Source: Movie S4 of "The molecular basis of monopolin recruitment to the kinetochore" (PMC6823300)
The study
The authors examine how the monopolin complex binds the kinetochore protein Dsn1 in budding yeast, and test point mutations in Dsn1 for their effects on chromosome segregation in meiosis.

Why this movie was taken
It is a representative live recording of sporulating S. cerevisiae (SK1) carrying the Dsn1 Box 3 mutation V104A F107A. Cyan is CEN5-GFP, marking the centromere of chromosome V on only one of the two homologs, so it follows one pair of sister chromatids. Red is Mtw1-tdTomato, a kinetochore label used to follow progress through meiosis; the text says such strains also carry Pds1-tdTomato, whose loss marks anaphase I onset. Maximum projection of 8 z-planes, contrast adjusted. Single panel; two cells are labelled A and B. Frames are probably 15 min apart (stated for the related figure). Imaging began after about 2 h in sporulation medium. Scale bar appears to read 2 µm.

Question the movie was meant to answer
In each labelled cell, how are the CEN5-GFP-marked sister centromeres distributed when the kinetochores first separate, and what happens to them afterwards?

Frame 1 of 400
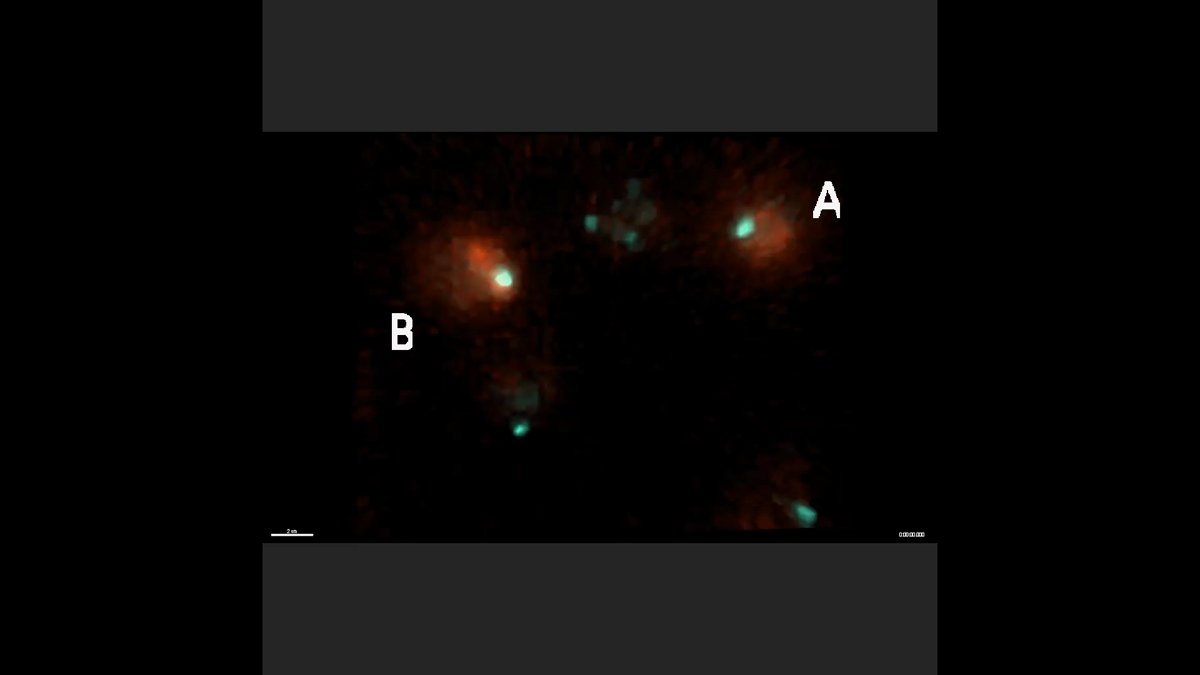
Cells A and B are diploid budding yeast that appear not yet to have begun anaphase I, each with its tagged sister centromeres still together. After premeiotic replication, cohesin holds sisters together. In wild-type meiosis I, monopolin (Csm1, Lrs4, Mam1 and the casein kinase Hrr25) binds Dsn1, within the same Mtw1 complex that carries the red label, and clamps the two sister kinetochores into one microtubule-binding unit. Sisters then travel to the same pole while homologs part, and separate only in meiosis II. The V104A F107A mutation alters one of the Dsn1 surfaces tested for monopolin binding. If that clamp fails, sisters could attach to opposite poles in meiosis I; pericentromeric cohesin, which outlasts anaphase I, would probably still restrain them.

Because only one homolog carries CEN5-GFP, the single compact focus in each labelled cell represents one sister pair, too close to resolve. Each focus sits at the edge of a diffuse tdTomato haze about the size of a nucleus. That haze is probably nuclear Pds1, the securin that holds separase inactive, perhaps with some dispersed Mtw1, which would place both cells before anaphase I. In A, Mtw1 shows no distinct clusters, as in prophase I. In B it is concentrated in two joined patches about 1.7 µm apart, with CEN5 at one of them, so B's kinetochores may already be lined up on a short spindle, close to anaphase I.

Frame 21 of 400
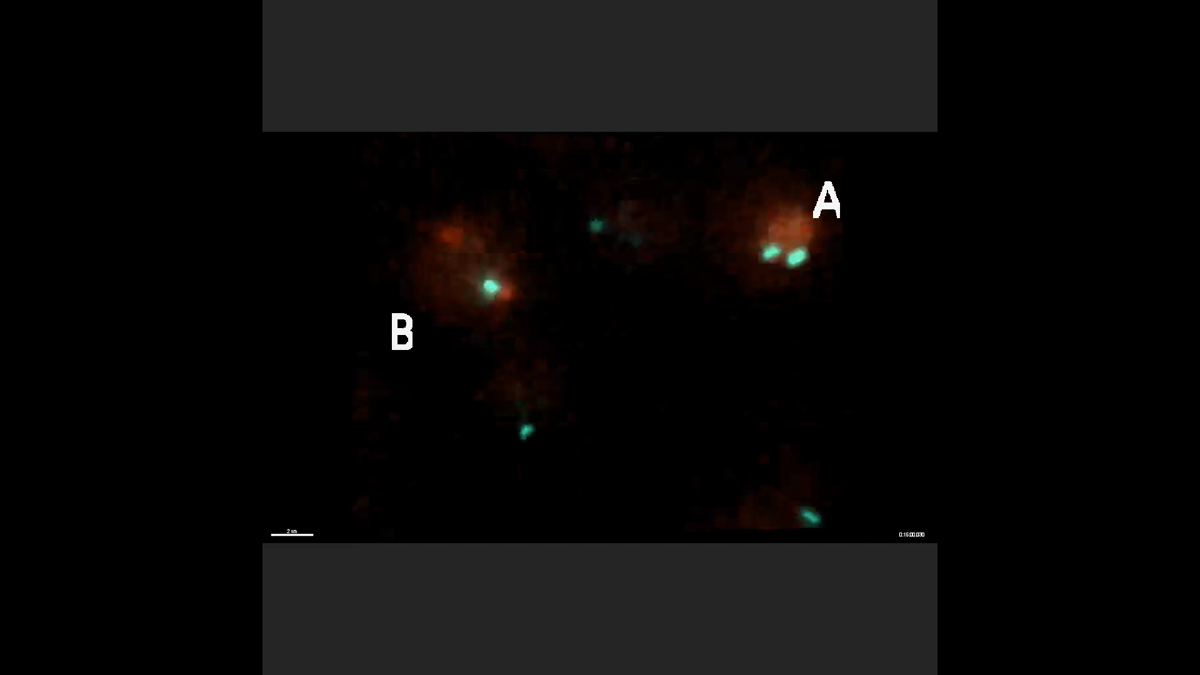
Cell B has probably entered anaphase I with its tagged sisters still together, while cell A is still before anaphase, its CEN5 signal showing as two foci. In B the nuclear haze has faded and Mtw1 now forms two clusters nearly 4 µm apart, as expected once APC/C destroys Pds1 and separase cleaves arm cohesin, freeing homologs to part. B's single CEN5 focus lies just inside one cluster, so at this marked centromere both sisters seem to be moving to the same pole despite the Dsn1 mutation.

Cell A keeps its haze and shows no two Mtw1 clusters, so securin is probably still present. Its two CEN5 foci are 1.2 µm apart, yet each is almost as bright as the single focus was 15 minutes ago, where two parted sisters should share that light. A's chromosomes may have moved while the z-planes were collected, so that one sister pair was caught twice. Telomere-led transport in yeast meiotic prophase can cover about half a micrometre in half a second (PMC8656277), and a sibling Dsn1-mutant cell that later sends its sisters to one pole shows similar doubles before anaphase. Because the foci are nearly saturated, a real split of sisters pulled toward opposite poles by a failed clamp stays possible. The clock shows about 15 minutes elapsed.

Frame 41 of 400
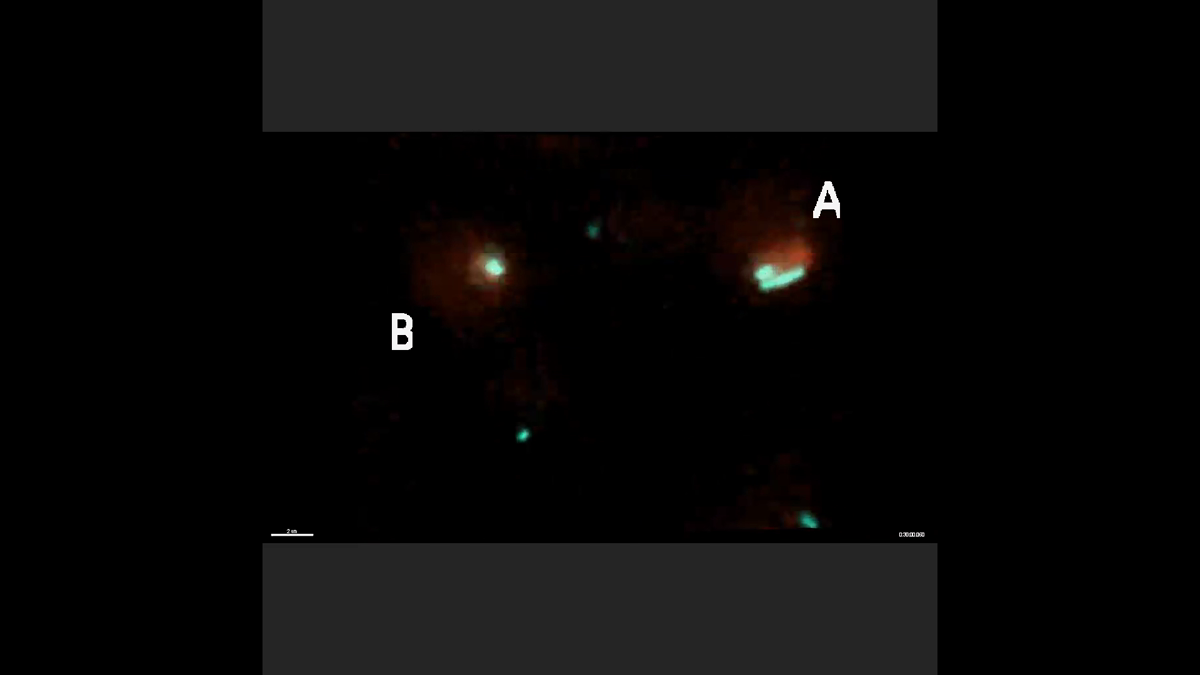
Cell A's tagged centromeres are probably moving rapidly within a nucleus that has not begun anaphase. The CEN5 signal is now a round focus beside a bar about 2 µm long, lying along the lower edge of the Mtw1/Pds1 signal. The bar is bright along its whole length, and the total CEN5 signal is about three times that of the single focus at the start, more than one sister pair should give however far it is stretched. One pair moving while the z-planes were collected would be recorded several times and drawn out like this. Chromatin stretched between sisters attached to opposite poles is the alternative, and near-saturated signal keeps it open. The haze is more compact but no dimmer, with its brightest patch near the bar's far end, so Pds1 seems to persist. Two Mtw1 clusters are still not visible.

Cell B still keeps its sisters together, in one CEN5 focus overlapping a pale patch that is probably Mtw1. Its second Mtw1 cluster is no longer visible. The spindle may have tilted along the viewing axis, or that cluster may have left the imaged planes. The cell's Mtw1/Pds1 signal keeps falling rather than returning to its starting level, which fits a cell already past anaphase I, although rejoining of the clusters cannot be excluded from this frame.

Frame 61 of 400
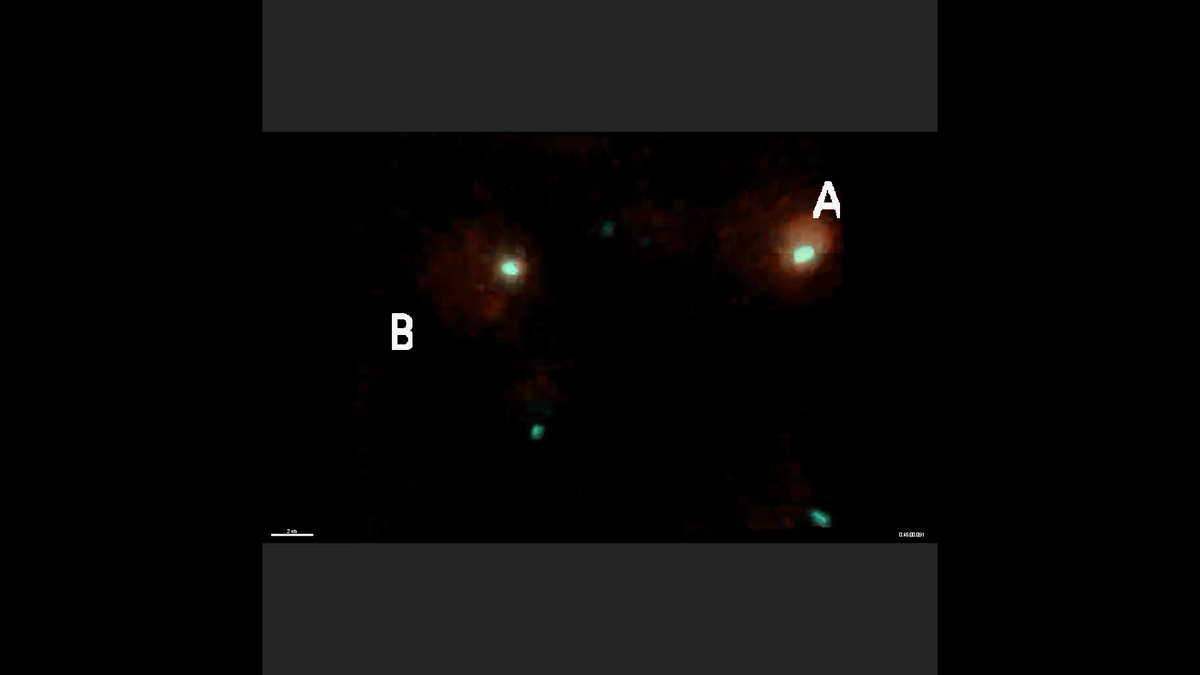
Cell A's CEN5 is again a single signal about 1 µm long, so its sisters have not parted for good and cohesion between them is probably intact. The focus and 2 µm bar are gone, and the single signal lies within a rounded Mtw1/Pds1 haze as bright as before. The return to one focus is what rapid chromosome movement caught during a z-stack would give. In prophase I yeast cells normally disassemble the outer kinetochore and keep microtubules off the centromeres (PMC3525924), so if A is still in prophase a spindle is unlikely to have done the pulling. If A has already built a spindle, cohesin-held chromatin recoiling after a brief two-pole attachment would look the same.

Cell B keeps its sisters in one compact focus within a small patch that is probably Mtw1. A second, faint Mtw1 patch without CEN5 lies a little over 2 µm away. It is probably the other homolog's chromosome set coming back into view, which fits a cell that has already separated its homologs and is now between divisions. The clock shows about 45 minutes.

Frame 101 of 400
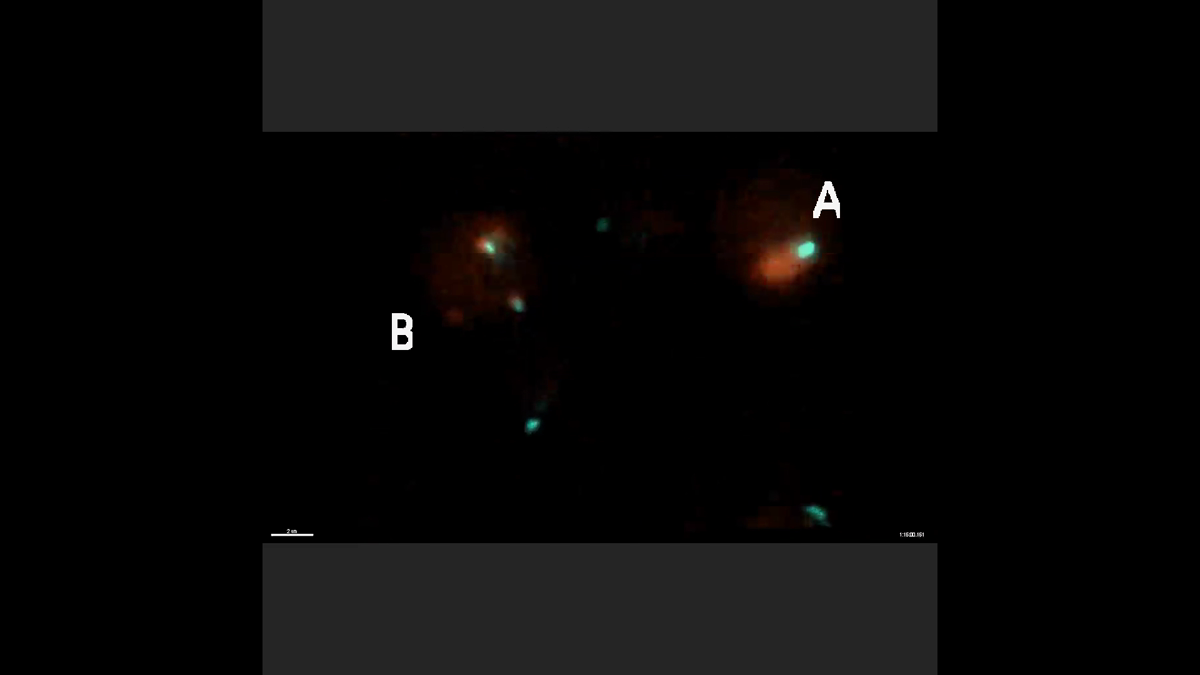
Cell B's sister centromeres have separated and moved apart, probably in anaphase II. The single CEN5 focus split at about 60 minutes to roughly 1 µm, and by 75 minutes the sisters are about 3 µm apart, each beside its own Mtw1 cluster. Such widening suggests that the remaining pericentromeric cohesin has been cleaved. A third Mtw1 patch without CEN5, on B's far side at both times, is probably from the other homolog's chromosomes, and at 75 minutes a fainter fourth patch lies next to one tagged sister. Homologs therefore seem to have parted near 15 minutes with both sisters on one side, and the sisters split about 45 minutes later, as in normal meiosis; same-pole cells in sibling recordings take about 30 to 60 minutes between these steps.

Cell A again has one CEN5 focus at the edge of a bright nuclear haze. Securin therefore probably persists. Its sisters remain close while the focus shifts around the nucleus from frame to frame, which fits vigorous chromosome movement before anaphase I better than a pair being held apart by a spindle.

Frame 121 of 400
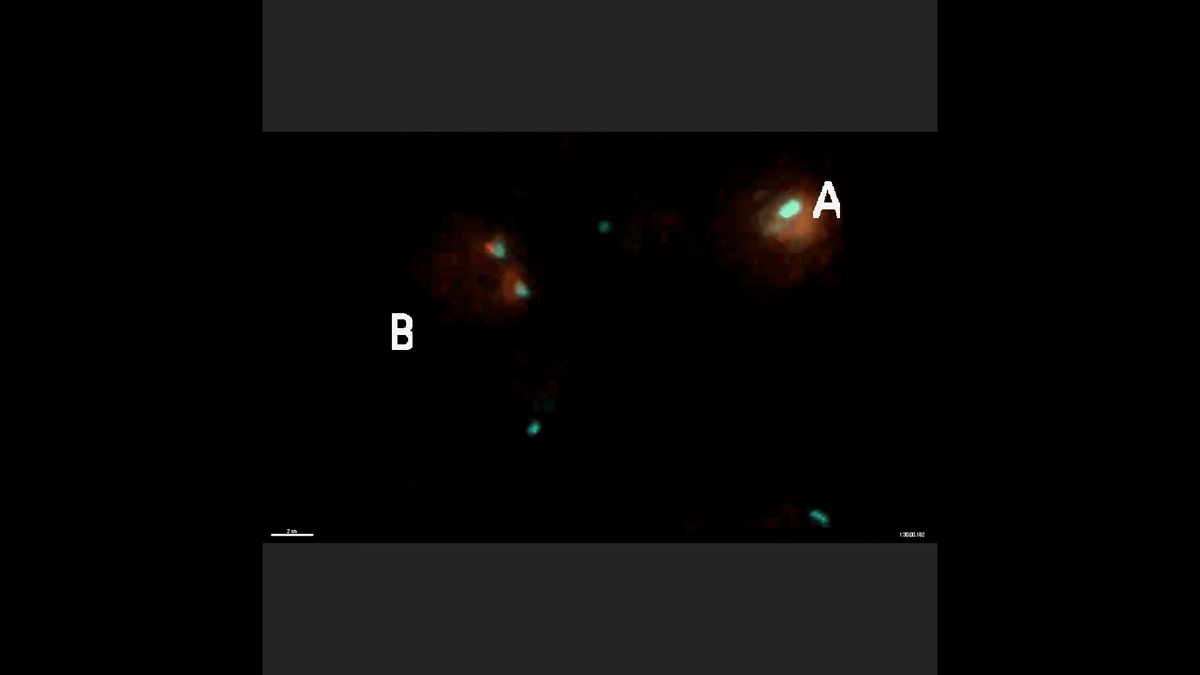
Cell B's sister centromeres remain apart, each still beside Mtw1 signal, but they have stopped spreading: their projected separation has fallen from about 3 to 2.1 µm by 90 minutes. If cohesion is gone, a tilting spindle or its disassembly after anaphase II could bring the sisters closer without rejoining them. If some pericentromeric cohesin survives, it could be pulling back sisters attached to opposite poles, though this would not explain why homologs appeared to part first. The separate CEN5-free patch is no longer distinguishable on B's far side, while the Mtw1 beside one sister has become broad. The untagged sets may have swung alongside that sister, or left the imaged planes.

Cell A still holds its sisters in one CEN5 signal about 1 µm long. The focus and bright haze have moved together by about 2 µm, probably because the nucleus moved or turned. Persistent haze and no paired Mtw1 clusters suggest that securin remains and that A is still waiting before anaphase I.

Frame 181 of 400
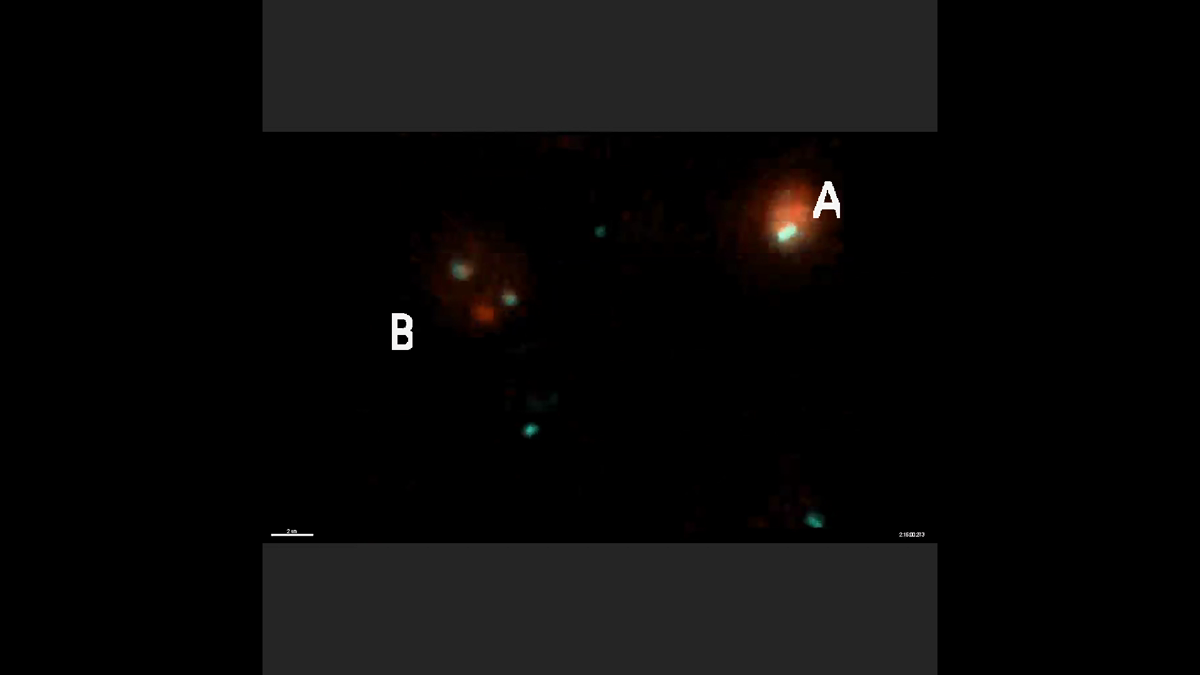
Cell B's sister centromeres now look disjoined into separate meiosis II products. They stay about 2 µm apart until 120 minutes, then measure about 2.8 µm at 135, and do not rejoin. Recoil by surviving cohesin should have brought them together, so the narrowing at 90 minutes was probably tilt or spindle disassembly. At 105 minutes two Mtw1 patches lacking CEN5 can be made out about 1 µm apart, besides the two that carry CEN5. Four Mtw1 positions, two of them tagged, fit a tetrad of chromosome sets. By 120 minutes the two untagged patches appear as one brighter patch, probably because they overlap in projection. This favours sisters having travelled together in anaphase I and split in meiosis II.

Cell A still holds its sisters in one CEN5 signal about 1 µm long, which shifts around a nucleus that keeps its bright haze. Its Mtw1/Pds1 signal has become brighter and more concentrated beside CEN5 without forming two clusters. Kinetochores may be gathering on a spindle while securin persists or still accumulates, so anaphase I has not yet begun.

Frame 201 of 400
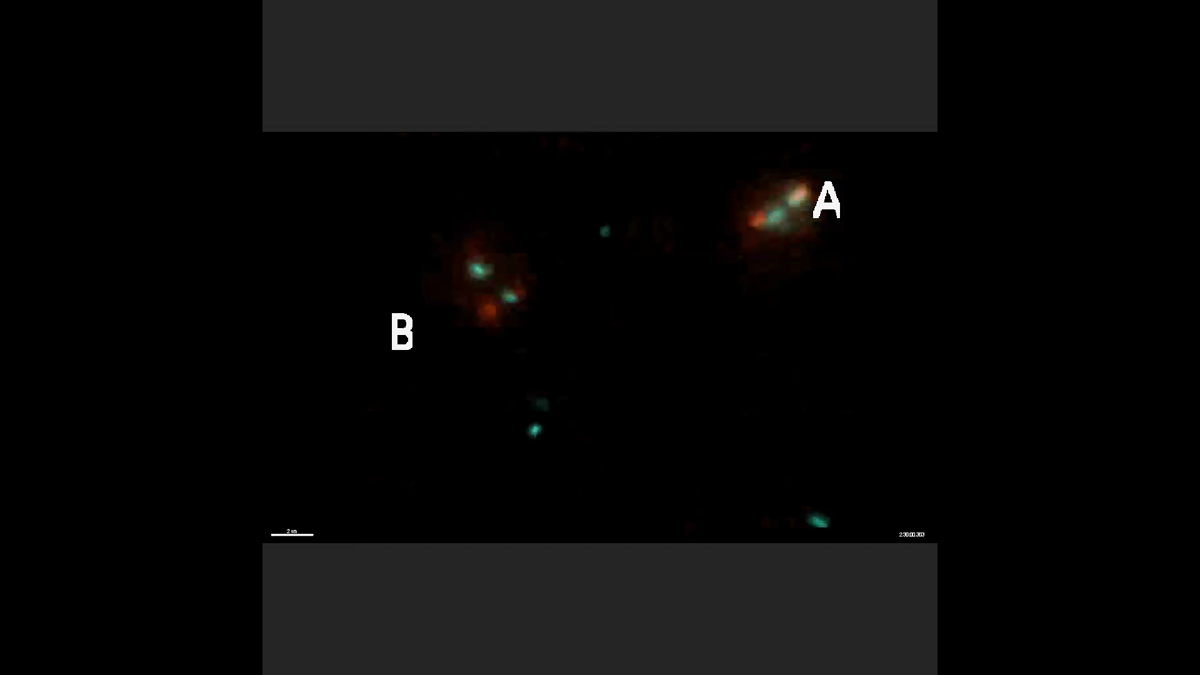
Cell A has probably now entered anaphase I, and its tagged sister centromeres are being pulled toward opposite poles. Within 15 minutes the bright nuclear haze has largely collapsed, as expected if APC/C triggers Pds1 destruction and frees separase. Mtw1 now resolves into two clusters about 2.2 µm apart. The CEN5 signal has split into two foci about 1.3 µm apart: one overlaps one Mtw1 cluster, while the other lies just inside the opposite cluster. This fits a failed monopolin clamp, with sister kinetochores attached to both poles. The inner focus may be lagging because pericentromeric cohesin, normally protected at this stage, still tethers the sisters. A could then stretch or recoil until that cohesin is lost, so separation alone does not show that cohesion has gone.

Cell B's sisters remain disjoined, now about 1.9 µm apart in projection, with the CEN5-free Mtw1 patch still present. Its narrower spacing is within its earlier range and probably reflects movement of separate nuclei.

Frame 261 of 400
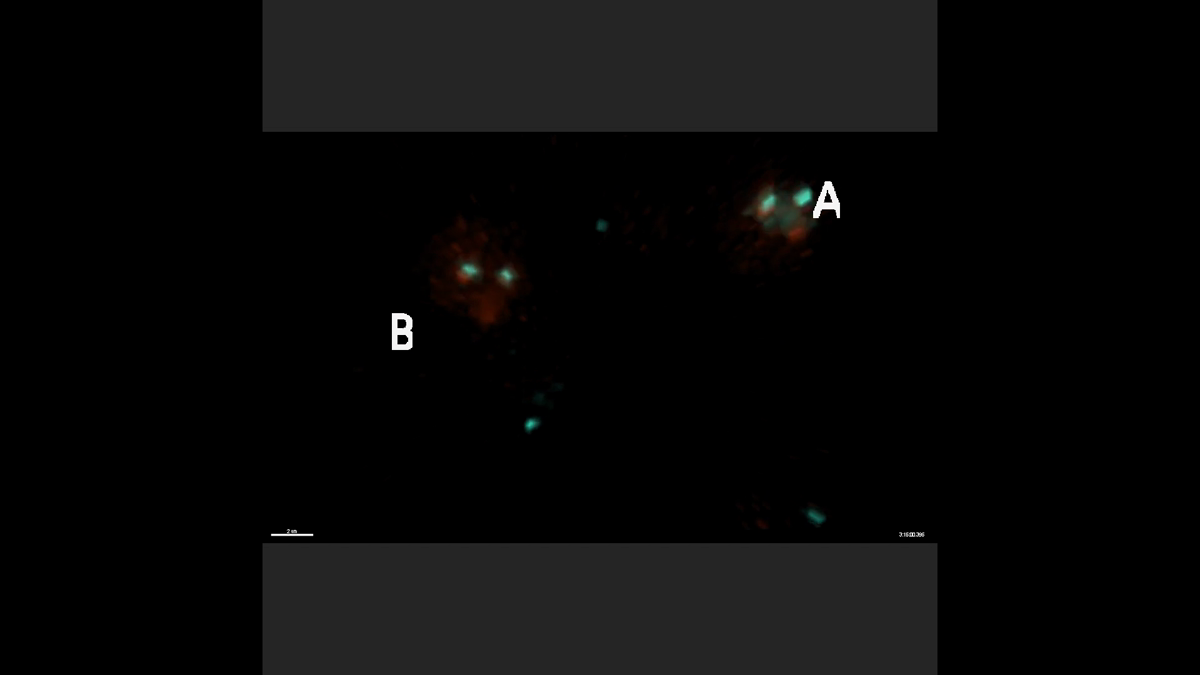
Cell A's tagged sister centromeres have been delivered to opposite kinetochore clusters, so this sister pair has probably split at anaphase I instead of travelling to one pole. By 165 minutes the sisters reach about 3.3 µm apart, each overlapping one of the two Mtw1 clusters, and the nucleoplasmic GFP has been drawn into two lobes with almost none between, as in an elongated anaphase nucleus. The focus that lagged at 150 minutes has therefore caught up, which strengthens the case for failed monopolin clamping. In other cells that lose mono-orientation, protected pericentromeric cohesin keeps split CEN5 sisters within about 2 µm at anaphase I (PMC6547162), so this wider separation suggests that A's sisters have lost that cohesion too.

The sisters then draw closer, to about 1.8 µm at 180 minutes and 1.7 µm at 195, without merging. The GFP-filled nucleus has become one continuous body again, so the anaphase I spindle has probably disassembled and let both sets come back together; recoil by residual cohesin is less likely but not excluded. Mtw1 patches lacking CEN5 now appear away from the sisters. They may be other chromosomes reorganising for meiosis II, although four sets are not resolved.

Cell B's sisters stay apart, about 1.8 µm now, consistent with separate nuclei. Its CEN5-free Mtw1 patch has become more diffuse, perhaps through defocus or kinetochore dispersal.

